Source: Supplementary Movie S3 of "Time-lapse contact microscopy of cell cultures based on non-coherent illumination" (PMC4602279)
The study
The authors place living human cell cultures directly over a bare image sensor, with no objective lens, light them with an unfiltered white LED, and test which cell behaviours can be followed in this way.

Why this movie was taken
To film a culture exposed to overheating. Human retinal pigmented epithelial (RPE1) cells are on a 175 µm-thick fibronectin-coated glass slide lying on the sensor; the same culture had just been filmed growing for about 33 h. Heating starts at the beginning of the movie: from 37 °C to 50 °C in 4 min, then 52 °C after 12 more minutes. The image is a single greyscale transmitted-light view with no stain or fluorescent marker; light and dark reflect how cells refract and diffract light. A bubble lies at the top edge. Images were taken every 4 min, for a stated 3 h (54 frames at this interval would span about 3.5 h). No clock or scale bar is visible; if one image pixel is one sensor pixel (5.6 µm), the field is about 3.6 × 2.7 mm.

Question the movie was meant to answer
Does anything about the cells or their surroundings change during heating, and if so what, when and where?

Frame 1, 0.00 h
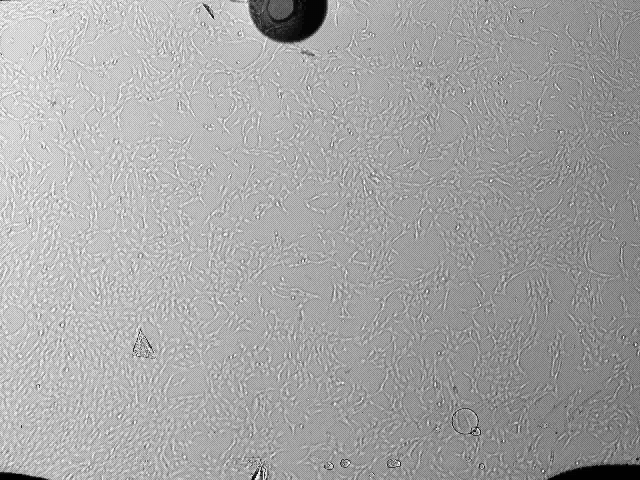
The RPE1 cells are in their normal 37 °C state, attached, spread and able to crawl on fibronectin after about 33 h of growth, with heating only just starting. These are human retinal pigment epithelial cells in culture. Their integrins grip the fibronectin and link it to actin, whose tension, together with microtubules, holds each cell flat and elongated and lets it crawl; this upkeep needs ATP and correctly folded proteins. The cells show that state here: most are slender and spread, lined up with neighbours in streams that enclose bare patches of substrate, and they pack closely in one corner of the culture. The layer is therefore not yet confluent. A few compact, strongly refracting cells could be rounded for mitosis or loosely attached and dying; one frame cannot separate these.

The experiment will push the culture to 50 °C and then 52 °C, far beyond the mild heat shock that cells usually survive by inducing chaperones. In other cultures, even a few seconds at 50 °C make nuclei leaky and lead cells to round and detach over 1–2 h while their outer membranes still hold, whereas flat fixation in place was seen nearer 70 °C [PMC6170430]. Rounding is therefore more likely here than fixation, although this heating will last far longer. The medium is also part of the system: warming lowers gas solubility and expands gas, so the bubble at the culture's edge may grow.

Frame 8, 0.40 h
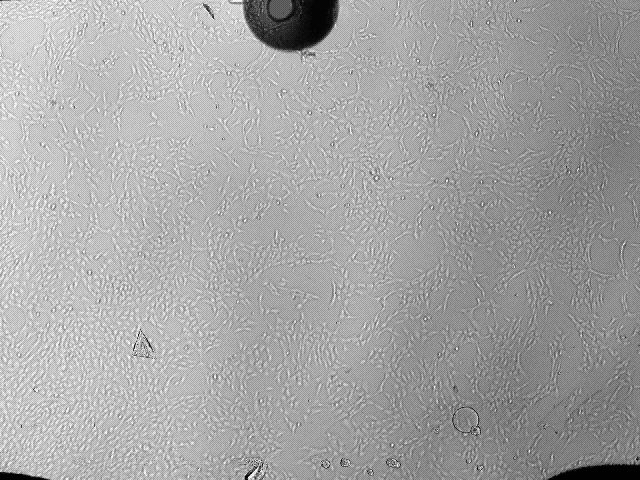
The RPE1 cells slow their crawling before they visibly collapse. After the first few minutes, the layer changes less and less from frame to frame: over 12 min it alters by as little as about half as much as in the hours of growth filmed just before heating. Most cells are still long at 0.23 h, although they refract light a little less, and a few have drawn in thin processes that bridged neighbours. Crawling needs ATP, actin turnover and adhesions that form and release, so heat probably disables one or more of these while existing adhesions still hold the cells spread.

The lull is short. By the stated schedule the culture reached 50 °C at about 0.07 h and 52 °C at about 0.27 h, and from about 0.34 h cells in the densely packed corner begin to shorten and refract more strongly. Elsewhere spindles shorten by only a few per cent up to 0.40 h. Residual actomyosin tension pulling on weakening adhesions would produce such retraction, but no marker here reports tension, adhesion or ATP. Some compact bodies that dot the layer could be rounded cells, large blebs or small gas bubbles.

The bubble grows steadily, widening by about one-fifth. Thermal expansion of its gas would add only about 5% in volume, so gas leaving the warmed medium, plus some water vapour, probably feeds it.

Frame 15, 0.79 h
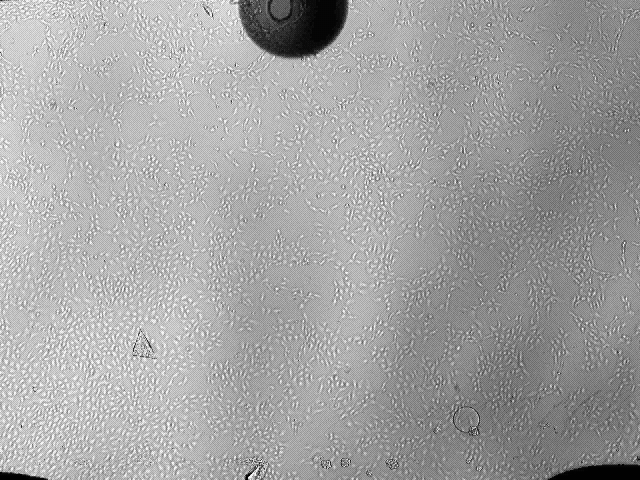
The RPE1 cells now lose their spread shape across the culture. Spindles shorten into compact, strongly refracting ovals, thin bridges between neighbours disappear, and cell chains break into rows of separate bodies. The densely packed corner leads: it is about halfway through the change by 0.44 h, against about 0.51–0.57 h for most of the layer, and some cells on the far side are still elongated at 0.79 h. This lead of only a few minutes could reflect uneven heating or differences in crowding and adhesion.

The cells stay near their original sites, which suggests retraction without widespread detachment. Probably, failing adhesions and cytoskeleton let residual actomyosin contraction and cortical tension pull each cell into a thicker form that focuses more light. Swelling after ion-pump failure could contribute. The delay fits other cultures, where damage becomes visible as rounding 15–30 min after a brief exposure to 50 °C [PMC6170430]. The near-synchrony points to direct heat injury, though rounding alone does not prove death.

The bubble widens by roughly another 15–18%, consistent with continued degassing of the medium.

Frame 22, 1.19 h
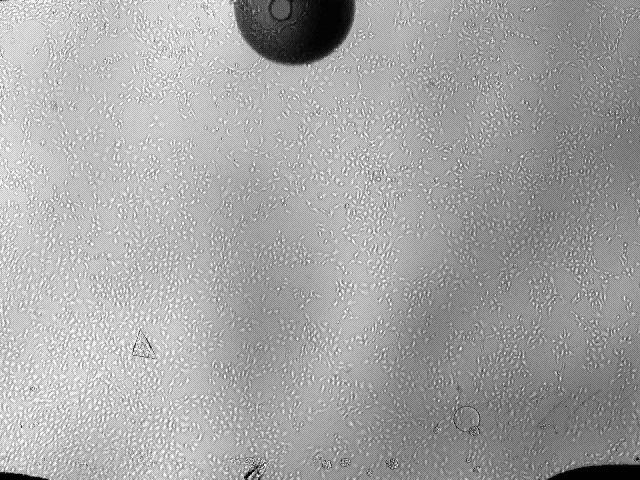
The last elongated RPE1 cells now give up their spread shape, so rounding reaches most of the culture. On the far side, where spindles persisted at 0.79 h, most cells are now short, strongly refracting ovals. Just below the bubble, a thin curved bridge between cells has broken into separate bodies. The late cells follow the same course with a delay, more gradually than the main wave, probably because they were heated less or gripped the fibronectin better. The densely packed corner, which rounded first, is not finished either: small gaps open between its cells as they draw in further, probably as the last cell–cell contacts and processes let go.

The rounded cells keep their places and none visibly respreads or migrates. Some adhesion or retraction fibres probably still tether them. The lack of recovery fits irreversible heat injury, but heating continues, so it cannot prove death.

The bubble widens by another 11% or so. If the culture is now holding at 52 °C, thermal expansion cannot explain this; continued degassing and evaporation into the bubble are more likely.

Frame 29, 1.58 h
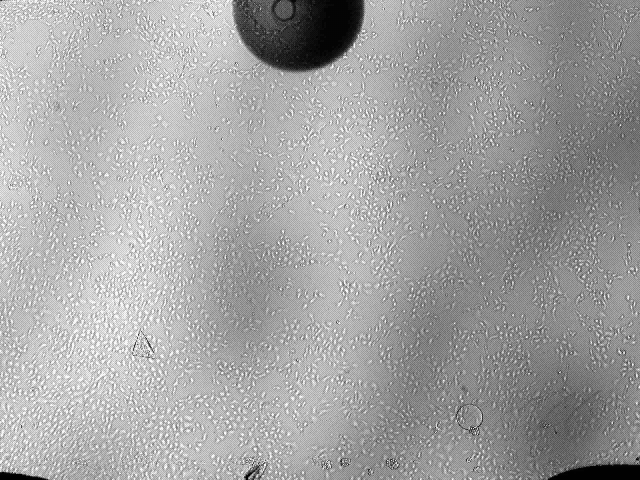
The RPE1 cells approach the end of their main shape change: the layer now consists mostly of rounded or short oval cells that stay in place on the slide, with no respreading or crawling. Remaining spindles and curved cells on the far side and below the bubble still shorten slightly, but clusters and bare patches keep their pattern. With adhesions and cytoskeleton probably disabled and little ATP left, the cells have little means of changing shape further. Their persistence argues against widespread detachment or complete dissolution, but transmitted light cannot show whether membranes are leaky, so death remains likely rather than proven.

The medium keeps changing while the cells change little. The bubble widens steadily by about 9%, almost equally on both flanks relative to the cells; continued growth still fits gas and vapour entering it. Cells and bubble also shift together by about 20 µm, chiefly after 1.42 h, while marks fixed to the sensor stay put: the slide is slipping, and the cells are not migrating. A diffuse shadow appears near the far lower corner by 1.47 h and persists. It is probably condensation above the culture, so the dimming there should not be read as cell loss.

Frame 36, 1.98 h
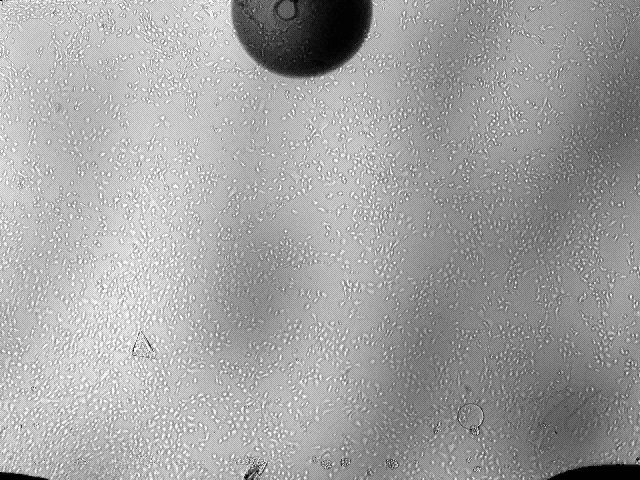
The RPE1 layer passes through the quietest stretch of the heating: its cells have collapsed into rounded or short oval forms and change only slightly further. Clusters, gaps and isolated cells keep their arrangement. A few remaining spindles shorten, and some pale, flatter cells draw into compact bodies, but none respreads, crawls or divides. Once adhesions and cytoskeleton have failed, a cell without usable ATP cannot rebuild protrusions, so the lack of recovery strengthens the case for irreversible injury. It still cannot date death or show membrane rupture, because heating has not been relieved.

The bubble remains the most obvious active change, widening gradually by about 8%, on both flanks and only slightly more on one. This fits continued entry of gas and vapour from the hot medium. Cells near its advancing edge are mostly covered where they sit and not swept ahead of it, so either they are still held to the substrate or a film of medium separates them from the gas. The whole slide again slips by about 15 µm, carrying cells and bubble together, which is not migration. The shadow near the far lower corner persists without clear cell loss beneath it.

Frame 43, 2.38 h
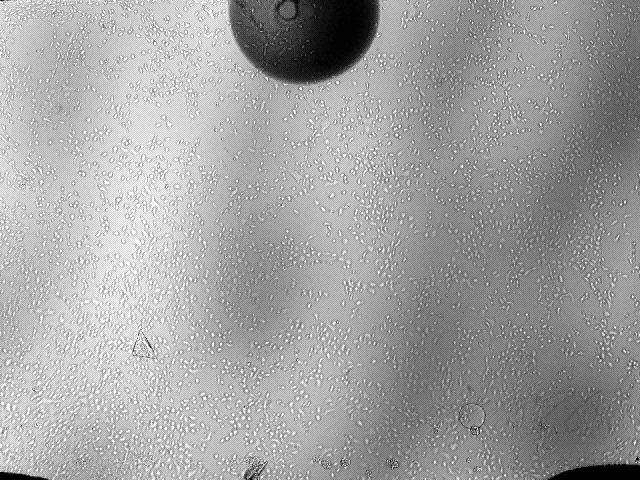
The RPE1 cells begin a second, slower change: on the side that holds the densely packed corner, rounded cells lose the bright centres that made them strongly refracting and become small, dark-rimmed bodies. The change is strongest in the upper part of that side, where the centres lose about a third of their contrast between 1.98 and 2.38 h although the background does not darken; it is weaker in the dense corner and middle, and absent on the far side. A cell focuses light because it is thick and rich in protein, so fading could mean leaking membranes, further shrinkage or flattening. A changing gap between slide and sensor, or more diffuse light, could mimic it. That it starts on the side that rounded early favours a cellular cause, without proving it.

The cells otherwise keep their places; none visibly respreads, crawls or divides, and residual spindles and pale flat cells shorten a little more. Whether any cell that fades has lifted off cannot be told.

The bubble widens by about 7%, on both flanks. Continued entry of gas and water vapour remains the likely cause. Its edge passes over nearby cells instead of sweeping them along, and outlines remain faintly visible through it, so its darkness does not mean cell loss.

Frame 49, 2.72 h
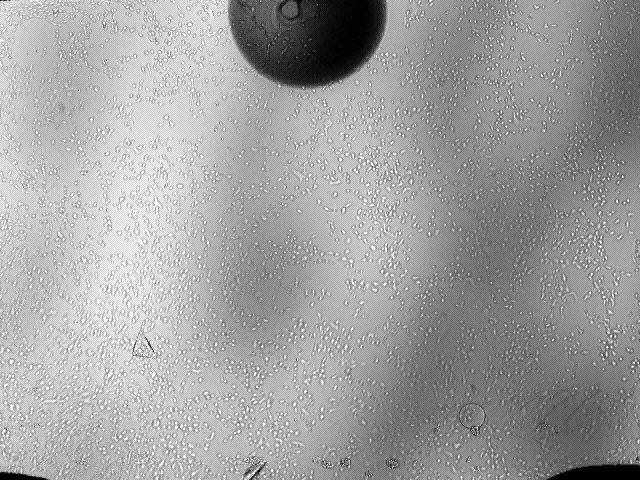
The fading of the rounded RPE1 cells spreads inward from the side that holds the densely packed corner. On that side most cells are now small and dark-rimmed, with faint centres, and patches between them in the dense corner look wider. In the middle of the culture and below it the bright centres lose a little over a tenth of their contrast between 2.38 and 2.72 h, while far-side cells still focus light strongly. Leaking membranes and loss of soluble protein would lower refraction in this gradual, regional way, and shrinkage or detachment could widen the gaps. A tilting slide or diffuse light through condensation remain alternatives, since no marker reports membrane state.

Shape and position change far less: individual ovals and residual spindles can be matched from start to end once a slip of the whole slide, about 16 µm, is allowed for. None respreads, crawls or divides, as expected if the cells lack a working cytoskeleton and ATP supply.

The bubble widens by about 6% on both flanks, and its pace has not slowed, so gas and vapour are still entering it. Cells at its edge are overrun, at most nudged by a few micrometres to about 15 µm as it reaches them.

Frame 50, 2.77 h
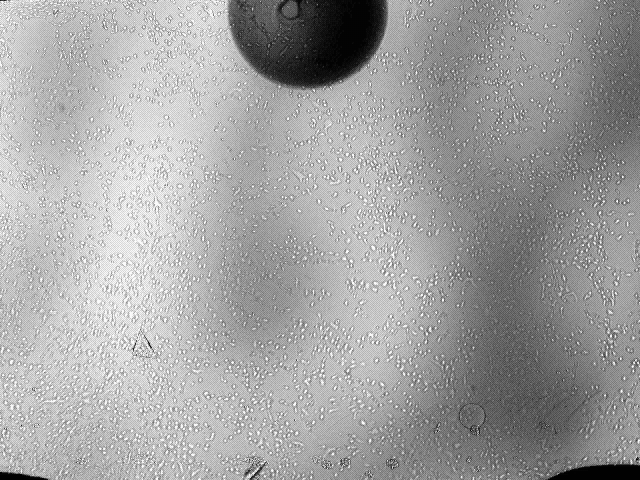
The RPE1 cells show no new shape response over these few minutes: the collapsed ovals and residual spindles keep their places, and none clearly respreads or crawls. So short an interval adds little about the slow loss of refractility already under way on the side that holds the densely packed corner.

The abrupt change is in the light reaching the cells. A broad shadow shifts across the far lower part of the culture, and the cluster it now covers fades almost to the background, while cells it uncovers regain strong contrast at their former sites. Loss of refractility could in principle mean that cells are leaking or flattening, but this coordinated fading and recovery follows the shadow's edge, and a ring-shaped mark fixed to the sensor also loses contrast beneath it. Condensation moving or merging above the culture probably dims and scatters the light, weakening the cells' diffraction contrast; this sudden fading is therefore not evidence of lysis.

The bubble widens by only about 1%, consistent with its slow growth continuing.

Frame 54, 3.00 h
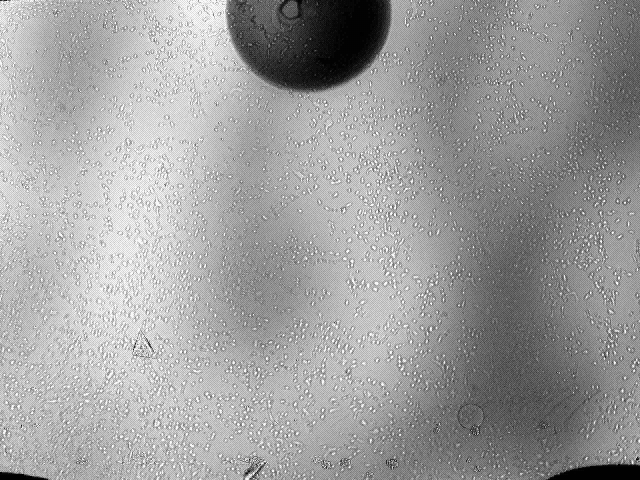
The RPE1 cells keep losing refractility while their places and general outlines persist. On the side that holds the densely packed corner most are now faint, dark-rimmed bodies, separated by wider clear patches, and cells in the middle and below it fade further. Far-side cells outside the shadow still have bright centres, weakened only slightly. None respreads or crawls. Progressive leakage of soluble protein from dead or dying cells would explain the fading; further shrinkage, some detachment, a changed slide–sensor gap or more diffuse light could contribute. It therefore supports continuing deterioration but neither dates death nor proves membrane rupture.

The fluid around the cells is still changing. The bubble widens by about 3–4%, which fits continued entry of vapour and residual gas. Inside its outline, the jagged dark line on its lighter side persists, running among the cell outlines; it has been visible since about 1.6 h, so it does not mark a late event. It may be the edge of a thin film of medium caught on the cells' raised bodies, or simply a refraction effect at the bubble's curved wall. If the film is incomplete, those cells face drying as well as heat.

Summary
RPE1 cells stay flat because integrins grip fibronectin and connect it to a tensed actin cytoskeleton, maintained with ATP and folded proteins. At 0.00 h they are spread, aligned and bridged. Heating undoes this in stages. Crawling slows first, while most cells are still long at 0.23 h. Rounding then starts in the densely packed corner at about 0.34–0.44 h, takes in most of the layer by 0.68 h and reaches the last far-side cells by about 1.19 h, with slight rounding afterwards. Failing adhesions and cytoskeleton, with residual contraction, probably cause it; other cells round 15–30 min after brief heating to 50 °C [PMC6170430]. No respreading, crawling or division is visible afterwards.

From about 2.0 h a second change spreads from the side with the dense corner toward the far side: rounded cells lose their bright centres and become small, dark-rimmed bodies. Meanwhile the bubble roughly doubles in width, on both flanks, probably fed by degassing and evaporation. The slide also slips by nearly 80 µm in all, carrying cells and bubble together; this is not migration.

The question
Yes: both cells and surroundings change. The movie answers clearly for cell shape, and partly for mechanism and fate. The 0.00 and 0.79 h frames show spread cells becoming short spindles and ovals; 1.98 h shows most of the layer rounded, and 3.00 h shows no recovery and weaker refraction over much of the culture. The bubble enlarges throughout, fastest before 0.79 h, covering nearby cells more than pushing them, and broad shadows, probably condensation, appear and shift. Because heating is never relieved, and there is no viability marker or unheated control over the same hours, neither the time of death nor membrane rupture can be established. Local temperatures are unknown, so timing cannot be matched to an exact threshold.

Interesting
Crawling slowed before cells rounded. Compared with the growth film just before, the layer's change over 12 min fell by up to about half by 0.2–0.4 h. Heat may stop actin turnover or ATP supply before adhesions fail. Confidence is moderate; combine a local thermometer with actin, adhesion and ATP reporters, and inhibit myosin before heating.

Rounding began in the densely packed corner and came last on the far side, with a lead of only some minutes over most of the layer. Crowding may weaken adhesion to the substrate, or that corner may have heated first. The order is fairly clear, the cause uncertain; map temperature and repeat with patterned densities.

Refractility faded after about 2.0 h, first on the side with the dense corner, where the background stayed bright, and hardly on the far side before 2.72 h. Membranes may leak there first; detachment, a tilting slide or diffuse light could also contribute. The fading is well supported, its cause is not; add a membrane-impermeant dye, fix the slide, prevent condensation and count attached cells. The sudden fading near 2.77 h is different, because it followed a shadow's edge.

